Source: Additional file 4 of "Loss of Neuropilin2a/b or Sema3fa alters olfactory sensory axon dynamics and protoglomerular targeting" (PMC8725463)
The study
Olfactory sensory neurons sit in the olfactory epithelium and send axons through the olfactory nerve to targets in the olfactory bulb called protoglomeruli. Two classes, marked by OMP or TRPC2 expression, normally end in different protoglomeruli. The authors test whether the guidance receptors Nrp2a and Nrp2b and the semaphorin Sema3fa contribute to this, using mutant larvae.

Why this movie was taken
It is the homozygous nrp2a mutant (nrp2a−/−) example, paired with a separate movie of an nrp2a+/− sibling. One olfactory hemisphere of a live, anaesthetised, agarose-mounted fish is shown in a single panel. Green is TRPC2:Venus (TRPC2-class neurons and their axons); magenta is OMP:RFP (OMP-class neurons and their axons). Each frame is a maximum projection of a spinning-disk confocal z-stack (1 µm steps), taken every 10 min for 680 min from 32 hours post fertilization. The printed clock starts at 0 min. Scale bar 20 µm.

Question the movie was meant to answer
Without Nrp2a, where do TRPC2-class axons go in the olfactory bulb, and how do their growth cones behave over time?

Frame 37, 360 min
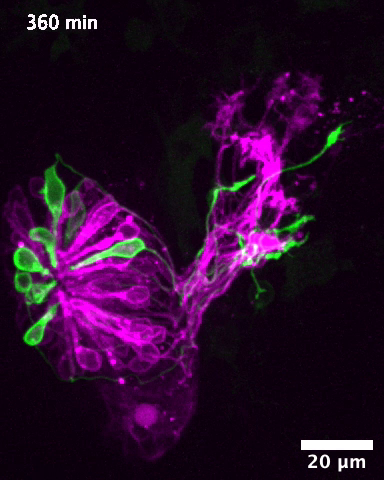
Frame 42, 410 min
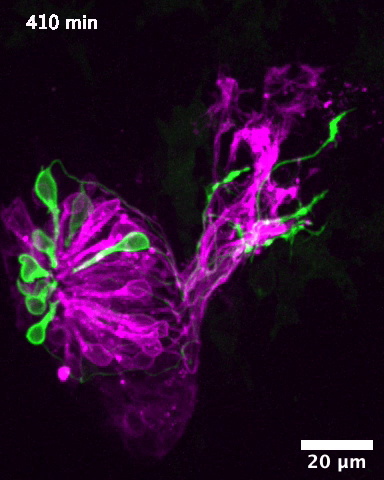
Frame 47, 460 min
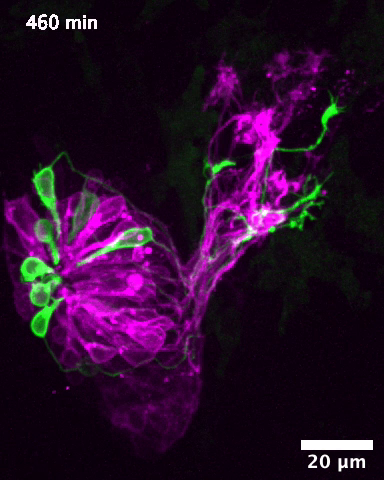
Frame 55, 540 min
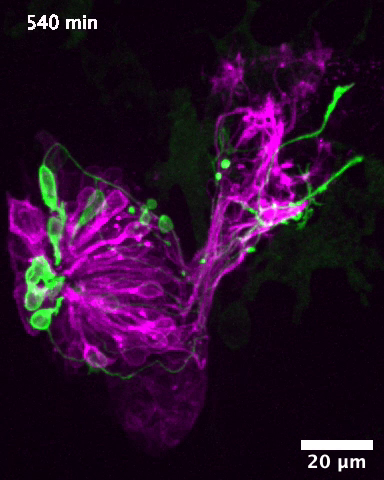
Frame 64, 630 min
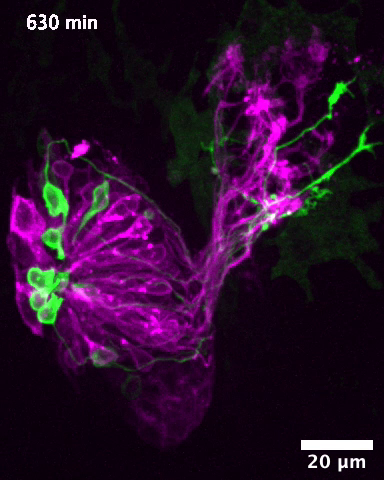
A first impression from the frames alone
A mobile OMP:RFP body tours the epithelium and changes from one diffuse body to several compact ones. Seen: a large, diffuse RFP body at 340 to 360 min is replaced by a compact bright one at 410 to 420, then bodies appear at the nerve corner (440), inside the rosette (460), outside its upper edge as two and then three (480 to 500), on the far edge (520, 600 to 620), back at the nerve corner (640) and as a cluster on the lower rim (660 to 680). If it is one carrier, it goes round much of the rosette and mostly follows its edge. Inference: this resembles a patrolling phagocyte with phagosomes that condense or divide. It carries RFP but no obvious Venus, although a TRPC2 neuron died nearby. Red protein surviving acid better than Venus could explain that (established knowledge).

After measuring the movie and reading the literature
A wandering scavenger carries dead smell-neuron remains
In one fish embryo, red remains from at least one dead smell neuron move for almost six hours around and through the developing nose, shrinking and then becoming several bodies, probably inside an unlabelled scavenger cell.

No leukocyte marker, z-stack or fast movie is available, so what carries the red body cannot be tested; the carrier is inferred.

What is seen is solid, in one fish. An OMP:RFP neuron at the lower rim rounds up and breaks into pieces at 310-330 min, and a smooth, diffuse red ball appears there. Until the end of the movie a bright body can be placed in 33 of 35 frames, along at least 362 um. Without hand linking, detector positions in 23 frames still form an ordered path (315 um, against at least 426 um in 20,000 shuffles), and no frame holds detections more than 11 um apart. The other three time-lapses give 0, 2 and 0 detections against 25 here. The route follows the lower rim and nerve corner, crosses the rosette, follows the upper edge, goes back inside, out again and round to the lower rim, so 'follows its edge' is only partly right.

The body shrinks from about 30 to about 14 um2 and brightens. It later becomes two, then three. Whether these come from division or from more meals is not settled. Total red is 31-41 in the unsaturated early frames and 61-69 at 480-500 min, after the body passes RFP-positive fragments that then vanish. That favours one added meal. But the total varies with position, was already 46 at 390 min, and falls to 35-45 by 600-650 min, so scattering and saturation may contribute.

The best explanation is an unlabelled motile phagocyte, probably a primitive macrophage, handling dead OMP neurons. The speed fits patrolling microglia, and macrophages with neuron-filled phagosomes are known in this organ after copper injury (PMC7848073). Satellite spots near the main body suit cargo within one cell. A second carrier is possible, especially for the fuzzy ball at 560-570 min.

The first reader's acid-stability idea is not needed: the first meal carried RFP, and no green rise was detected in the body after the TRPC2 neuron died.

The source paper notes occasional apoptosis, citing this movie, but the passages searched say nothing of clearance, and Fig. 6 crops the epithelium away after 0 h. One sema3fa+/- fish shows a similar ball, but no tour, after an OMP cell dies. This is ordinary corpse clearance at an early stage: a new case of a known kind, one track in one fish.

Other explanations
1. Several carriers or unrelated bodies at different depths (30%). For: a diffuse ball reappears at frames 57-58, near where one stood at frame 47 and 20 um from the frame 56 position. Its red total, 20-30, is about half of the 47-53 at frames 52-53, though tissue background is high there. Against: no frame had detections more than 11 um apart.
2. One meal that only divides (40%). For: the clump separates between frames 50 and 51; red totals vary about twofold with position, so depth scattering and saturation could make the rise. Against: 61-69 in tissue-free frames 49-51 exceeds every earlier unsaturated value.
3. Free-floating corpse or fluid-borne debris (5%). Against: it crosses tissue and reverses, while other red spots stay put, for example beside the TRPC2 neuron at frames 46-53.
4. Neutrophil, neural-crest or epithelial phagocyte: not excluded. Multiple large inclusions favour a macrophage (inference; a check contrasts macrophages and neutrophils).
5. Focus or imaging artefact: rejected for the main track; the frame 36 ball is sharp-edged with neighbours in focus. The fuzzy ball at frame 57 could be out of focus.
6. Venus lost in acid, RFP kept: untested and not needed. The first meal was an OMP:RFP neuron. Green change in the body was -7 to 12 after the TRPC2 neuron died (frames 61-64) and 8.5-14 before (42-44), so no uptake was detected; rapid quenching cannot be excluded.

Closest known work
Nearest: PMC7848073 (passages opened). Neutrophils and macrophages populate the zebrafish olfactory organ; after copper at 5 dpf, macrophages swell, form multiple phagosome-like structures and appear to engulf OMP:YFP neurons, and local and 'wandering' macrophages are tracked. Same tissue and behaviour. Left as new: about 38-43 hpf, undamaged tissue, and cargo followed for hours, in one fish and without a marker.
- PMC4553390 (passages opened): marked spinal microglia patrol, engulf a soma in about 27 min and carry remains away. Same kinetics; laser killing, other site.
- PMC9674339 (passages opened): zebrafish microglia engulf neurons one at a time. Consistent with sequential meals; other site and stage.
- PMC13250125 (passages opened): cites fusion of phagosomes into one gastrosome. Here bodies become more numerous.
- PMC7612538 (abstract only): live tracking of corpse clearance by Drosophila embryonic macrophages.

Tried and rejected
- Noise or codec artefact: the detector gives 0-2 events in the other movies.
- A clean doubling of red: my first reading (32 to 62). With other thresholds and frames 38-39 as baseline it is 1.5-2 times, and later frames fall; claim narrowed.
- Venus uptake: no green rise detected; small green values are confounded by visible blocky colour compression.
- Carrier killing the TRPC2 neuron: the body passes below it at frames 47-48, 40-50 min before it deforms at 52. One event in projection, and the carrier is at the far edge at 52; no claim.
- Intensity conservation during condensation: not measurable, about a third of the core saturates in most frames from 40 on.
- Earlier meals: no moving bright body before frame 30.

